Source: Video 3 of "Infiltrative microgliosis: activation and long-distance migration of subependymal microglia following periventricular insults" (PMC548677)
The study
The authors examine microglia lying next to the brain ventricles of adult mice. They inject substances into the cerebrospinal fluid of the left lateral ventricle, then use histology and confocal time-lapse of live brain slices to study how these cells respond.

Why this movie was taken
It shows the tat-treated condition; a separate movie shows the deactivated-tat control. An adult male C57BL/6 mouse received 2.0 nM recombinant HIV-1 tat protein into the ventricle, and live slices (200–400 µm) were prepared 24 h later. Microglia are labelled with fluorescent IB4 lectin, shown in red (Alexa 488 or 568; which one is not stated for this movie). IB4 can also label blood vessel endothelium. Single panel; 'v3v' in the first frame marks the ventral third ventricle, at the bottom. Each frame is a 2D projection of 6 confocal images 8 µm apart, taken every 90 s; the file has 31 frames and no printed clock. Original magnification 20×; field 700 × 700 µm.

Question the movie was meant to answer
After tat injection, do labelled microglia near the ventricle stay in place or change position or shape, and in which parts of the field?

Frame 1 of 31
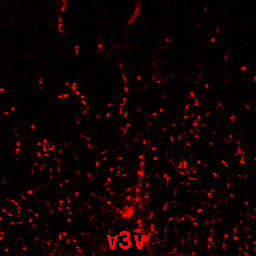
This is a live slice of brain around the ventral third ventricle, 24 h after HIV-1 tat entered the cerebrospinal fluid. Ependymal cells line the ventricle, and behind them microglia normally hold spaced territories, with somata largely in place while fine processes survey the tissue. Tat delivered into the left lateral ventricle can be carried by CSF to the third ventricle and cross the ependyma. In other work, tat activates microglia, acts as a chemoattractant and induces chemokines such as CCL2. The movie therefore asks whether microglia near this CSF border move or change shape.

IB4 lectin, which binds galactose-containing glycans on microglia and endothelium, marks many small, compact profiles, probably microglial somata with short processes. They are denser toward the ventricle and sparser far from it. Labelled cells and diffuse signal also line the midline above the ventricle, with one large aggregate beside it, perhaps clustered microglia. The long smooth segments farthest from the ventricle are more likely capillaries, and some beaded rows may be microglia along vessels.

The crowding fits recruitment toward the CSF, but normal regional density or uneven lectin penetration could also produce it. Fine processes are poorly resolved, so compact shape alone does not prove activation, and one frame cannot show movement.

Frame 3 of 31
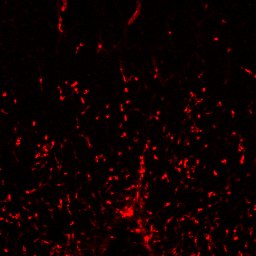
Many IB4-labelled cells are crawling and changing shape within 3 min, so they are not the stationary, surveying microglia expected in resting tissue. In the sparse tissue far from the ventricle, several compact cells shift in the same direction in both 90 s steps, some by about 20–30 µm (roughly 7–10 µm/min). The nearby vessel segments stay fixed, which argues against slice drift. One rounded cell has stretched into a rod, as a migrating cell does when actin-driven protrusion leads and the rear lags.

Several of these distant cells move away from the ventricle, but others move sideways or toward it, so there is no common drift toward the CSF yet. Cells in the beaded row beside the midline have rearranged, supporting separate cells along a track. The large midline aggregate and some neighbouring cells hold position.

Tat or tat-induced chemokines could drive this motility, but slicing injury also activates microglia. Some of the fast cells might be infiltrating macrophages, which IB4 also labels.

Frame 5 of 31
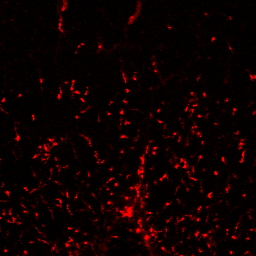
The IB4-labelled cells keep crawling, and part of the traffic now clearly follows tissue tracks. Two compact cells advance one behind the other along a faint vessel-like strand, about 15–20 µm away from the ventricle in 3 min, while the strand stays put, so they are probably moving along a capillary wall. In the beaded midline row, by contrast, two cells shift toward the ventricle, which still argues against one shared gradient setting direction.

Movement comes with extension and contraction: lateral to the midline, a rod-shaped cell travels some 20 µm and ends compact, consistent with a rear pulled in by actomyosin. A far cell advances in the first 90 s, then nearly stops, so migration is intermittent.

Other cells stay and only reshape. A forked cell beside the midline retracts one arm and stretches another way, and the large aggregate holds its place. Nearer the ventricle, crowding makes individual paths uncertain.

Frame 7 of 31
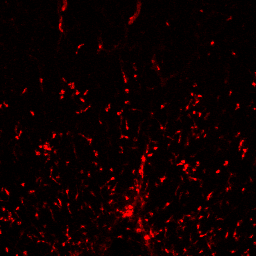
Microglia and possibly macrophages labelled by IB4 keep migrating, but neighbours head in opposite directions, which looks more like raised random motility (chemokinesis) than travel up one tat or chemokine gradient. In the sparse tissue lateral to the midline, one cell moves about 20 µm away from the ventricle in 3 min, while two others nearer the midline each move a similar distance toward it. The farthest cells are just as mixed, and the vessel segments stay fixed.

One of the cells moving toward the ventricle completes a migration cycle in 3 min: it is compact, stretches along its path, then is compact again further on. This supports leading protrusion followed by rear contraction, probably driven by actomyosin. A neighbour pulls in its tail within 90 s and then barely moves, so rounding can also be a pause.

The pair on the vessel-like strand has slowed, again showing intermittent movement. The large midline aggregate changes outline but stays anchored.

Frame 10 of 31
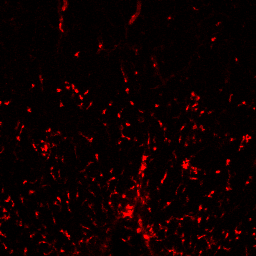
IB4-labelled cells are now gathering locally in some places while others keep roaming. Lateral to the midline, separate cells in a loose group draw together over 4.5 min into a tight knot, with a second small clump beside it. Farther lateral, another group rearranges as cells bunch at its end away from the ventricle. Such convergence could follow a local cue, such as ATP from damaged cells or chemokine from neighbouring microglia, though the projection can make cells at different depths appear joined.

Between the knot and the midline, the formerly forked cell stretches from about 23 µm into a rod roughly 38 µm long but barely advances, and two compact cells between the knot and the far-lateral group change outline slightly without leaving. Shape change therefore does not by itself mean migration.

Far from the ventricle, one cell keeps a steady course toward the midline at about 7 µm/min, another moves toward the ventricle and others away. This still favours mixed motility over a shared CSF-directed gradient. The vessels and large midline aggregate remain in place.

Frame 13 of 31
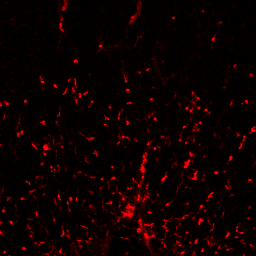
The gathering of IB4-labelled cells is partly reversible. The knot beside the midline opens over 4.5 min: a cell emerges from its side away from the ventricle and separates, while the remaining mass stretches into a rod, so the earlier convergence was probably close contact rather than lasting fusion. Its neighbouring clump condenses instead, and across the midline a loose cluster tightens into a bright core. Such different local outcomes suggest short-lived cell contacts or local cues, although projection can exaggerate joining and parting.

Far from the ventricle, a cell steps off a faint vessel-like strand and crawls about 20 µm toward the midline while the strand stays fixed. Vessels may therefore guide these cells without confining them. Two widely separated cells head steadily toward the ventricle at about 4 µm/min, but another moves away at 5–6 µm/min, so direction remains mixed. Near the midline, an anchored rod only shortens, and the large aggregate still holds position.

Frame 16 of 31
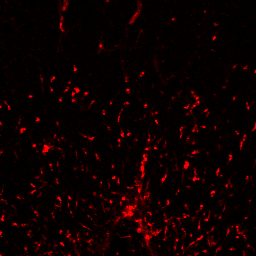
Encounters between the IB4-labelled cells do not set a common course. Lateral to the midline, one cell leaves a fixed vessel-like strand and crawls toward the ventricle at roughly 7–8 µm/min, while a close neighbour moves about 20 µm the opposite way over the same 4.5 min. One gradient read alike by both cells would not predict this, so locally steered or random motility remains likelier.

Beside the midline, the forked cell apparently draws in its arm as another cell arrives from farther out, leaving two compact bodies side by side. Some changes of that "single" cell's shape may therefore reflect overlapping neighbours.

Other cells deform without travelling: on the opposite side, a large body stretches into a rod and rounds up again in place, perhaps through actomyosin contraction while its adhesions hold. Vessels and the large midline aggregate stay put, so the tissue remains a stable reference.

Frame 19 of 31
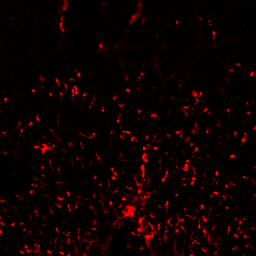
Contact between the IB4-labelled cells stays temporary. Beside the midline, the two bodies that had come side by side now part: one stretches across toward the midline and the other crawls about 20 µm, partly toward the ventricle, while a third neighbour moves about 15 µm away from it. This strengthens the view that overlapping separate cells made up the "forked" cell. Far lateral, another large body apparently resolves into two, one of which moves about 25 µm off, roughly 6 µm/min.

Polarity also changes without travel. Lateral to the midline, a rod aligned along the ventricular axis swings sideways in place, probably by building a new actin-rich front, and a large anchored body becomes star-shaped.

Near a fixed capillary, a faint streak shortens and seems to slip some 40 µm away from the ventricle, so some faint "vessel-like" strands may be deep, elongated cells. Direction remains mixed, and the midline aggregate stays anchored.

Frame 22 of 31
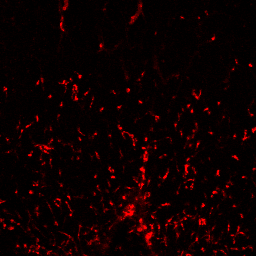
The IB4-labelled cells, microglia or macrophages, are still meeting, parting and steering independently. Beside the midline, a cell shortens and moves about 15–20 µm toward the ventricle until it lies against the previously separated group, which stretches into a chain. Cells may be using one another or a shared track as a guide, though projection cannot prove contact. Across the midline, by contrast, a compact clump unravels into a rod and an arc.

Closer to the ventricle, another cell turns from pointing along the ventricular axis to lying across it. It passes through an irregular shape and barely travels, so it probably retracts one front and builds another.

Far from the ventricle, opposite moves persist: one lateral cell crawls about 30 µm toward the midline and away from the ventricle (about 7 µm/min), while a compacting body shifts slightly toward the ventricle. Mixed directions still argue against a single CSF-directed gradient. The vessels, the large midline aggregate and much of the beaded row hold position.

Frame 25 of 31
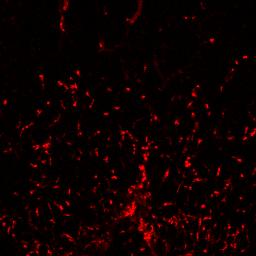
The IB4-labelled cells continue to separate from close neighbours and migrate on independent courses. Beside the beaded midline row, a compact body resolves into two: one part crawls about 30 µm away from the ventricle (about 7 µm/min), while the other stays beside its neighbour. They were therefore probably adjacent cells, not one. The nearby chain does the reverse: its leading end advances about 20 µm toward the ventricle and detaches as separate beads, probably cells sharing a track.

In the sparse tissue, one lateral cell moves steadily about 35 µm toward the ventricle, while another on the opposite side moves about 27 µm away from it. This again favours stimulated motility without a shared CSF-directed gradient.

Other cells contract in place. The star-shaped body gathers into a bright core, and an anchored rod across the midline thickens into a wedge, then rounds into a lobed mass, consistent with process withdrawal through actomyosin tension. The capillaries and large midline aggregate remain anchored.

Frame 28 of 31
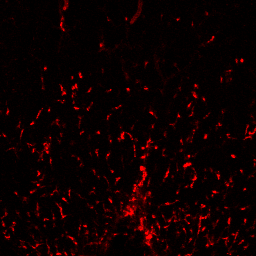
The midline cells nearest the ventricle, until now the most settled, are rearranging. Over 4.5 min the large aggregate keeps its position, but its bright core shrinks by about a quarter. Meanwhile, a short row of cells turning off the foot of the column above it becomes a chain down to the aggregate, and labelled signal in this gap nearly doubles in area. Cells may be leaving the aggregate, arriving from the column, or both. Total label barely changes, so bleaching alone does not explain it, but a change in depth could contribute.

Elsewhere individual steering persists. Lateral to the midline, a cell separates from a stationary neighbour and crawls about 25 µm away from the ventricle, while a more lateral cell moves steadily about 27 µm toward it. Across the midline, a slender extension leads one cell: its body follows for about 10 µm in 90 s, slows, then rounds and almost stops, probably through actin-driven protrusion and rear contraction.

Extension need not produce travel: nearer the ventricle, a cell lengthens to nearly 50 µm while its body stays. The lobed mass flattens into a crosswise bar in place, and bodies beside it join into an arc, perhaps only in projection. Capillaries stay fixed.

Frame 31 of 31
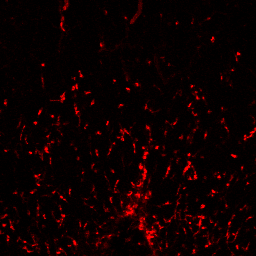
Even at the end of this 45 min series, IB4-labelled cells are still migrating and repolarising rather than settling. In sparse tissue, one cell beside the midline crawls about 30 µm away from the ventricle (6–7 µm/min) and a far lateral cell moves about 20 µm the same way. Another creeps roughly 10 µm toward the ventricle, so no shared direction appears.

Across the midline, the crosswise bar swings toward the ventricular axis and lengthens while staying put, probably replacing one actin-rich front with another. The adjoining arc pulls in its end nearest the ventricle, as contraction would. Nearer the ventricle, separate streaks become a beaded line nearly 100 µm long, too long for one ordinary microglial cell. Several cells or processes may have aligned on a track, though depth projection could join them.

Capillaries stay in place. The midline aggregate keeps its position but stays loose, its bright core no longer re-forming, while labelled bodies persist in the gap above it. In the deactivated-tat control slice, few compact cells are labelled and none is seen crawling between fixed vessels. Slicing alone therefore probably does not produce this motility, although that control is dim, bleaches quickly and is a single slice.

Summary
Microglia normally hold territories and survey with fine processes. In this slice, taken 24 h after tat entered the CSF, IB4-labelled cells (microglia, perhaps with macrophages) instead crawled from the first minutes (frame 3, 3 min) to the end (45 min). Speeds were uneven: the typical 90 s step ran at about 2.5 µm/min, but about a third of steps in the sparse tissue exceeded 4 µm/min and the fastest tenth reached 7 µm/min or more. Some cells extended and then shortened further along their path, consistent with actin-driven protrusion followed by actomyosin contraction; others reshaped or turned without travelling. Travelling cells tended to keep their heading for several minutes. About 70% of clear steps lay closer to the midline's axis than across it, in both directions, as if cells shared aligned tissue tracks; a few followed vessel-like strands. Lateral to the midline, cells gathered into a knot by 13.5 min (frame 10) that opened by 18 min; other groups parted around 27 min and 36 min. Capillaries shifted only about 6 µm in 45 min, so slice drift does not explain the movement. The midline aggregate held its place, but its bright core shrank by about a quarter between 36 and 40.5 min (frames 25–28) as cells formed a chain above it. Mixed headings fit stimulated, locally steered motility better than one gradient from the CSF, although the chemical cues themselves were not seen.

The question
Many labelled cells change both position and shape. Movement is clearest in the sparse tissue far from the ventricle and lateral to the midline (frames 3, 7, 16, 25 and 31), both toward and away from the ventricle. The midline aggregate and some rods stay in place but reshape. Nearer the ventricle, cells also move, turn and rearrange (frames 22, 28 and 31), but crowding, 90 s gaps and depth projection make single paths unreliable. There is no net recruitment toward CSF; if anything, slightly more steps (about 54–57%) go away from it, too small an excess to be sure of. In the deactivated-tat control movie, few compact cells are labelled, none is seen crawling, and mainly fixed vessels and midline signal appear. Both slices were cut, so active tat, rather than slicing alone, is the likelier cause. The comparison is limited to one dim, fast-bleaching control slice, in which unlabelled resting microglia would not be seen.

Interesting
1. Some cells crawl at 6–8 µm/min while others only wobble. In prion-diseased brain slices, reactive myeloid cells likewise divide into high- and low-mobility groups and move intermittently (PMC12782555), so fast motion alone does not identify infiltrating macrophages. Confidence in fast motion is high; in identity, low. Image slices from mice with separate microglial and monocyte reporters (for example CX3CR1-GFP with CCR2-RFP), using faster, three-dimensional tracking.

2. Clusters form and dissolve within minutes (frames 10–13 and 19–25), perhaps through brief ATP or chemokine cues. Confidence is moderate, because projection can fake contact. Test with full z-stacks, comparing clustering with chance encounters, then with P2Y12 or CCR2 blockade.

3. From frame 2 to frame 31 the midline aggregate's bright core shrinks by about 40%, while the bright area along one ventricular wall grows by about a quarter. The wall grows gradually, mostly before the aggregate loosens late (frames 25–28), so simple transfer from one to the other does not fit well. Cells may be redistributing along the CSF border. Confidence is moderate in the change and low in the cause; focus change or lectin redistribution could contribute. Photoconvert aggregate cells and follow them, alongside deactivated-tat slices.

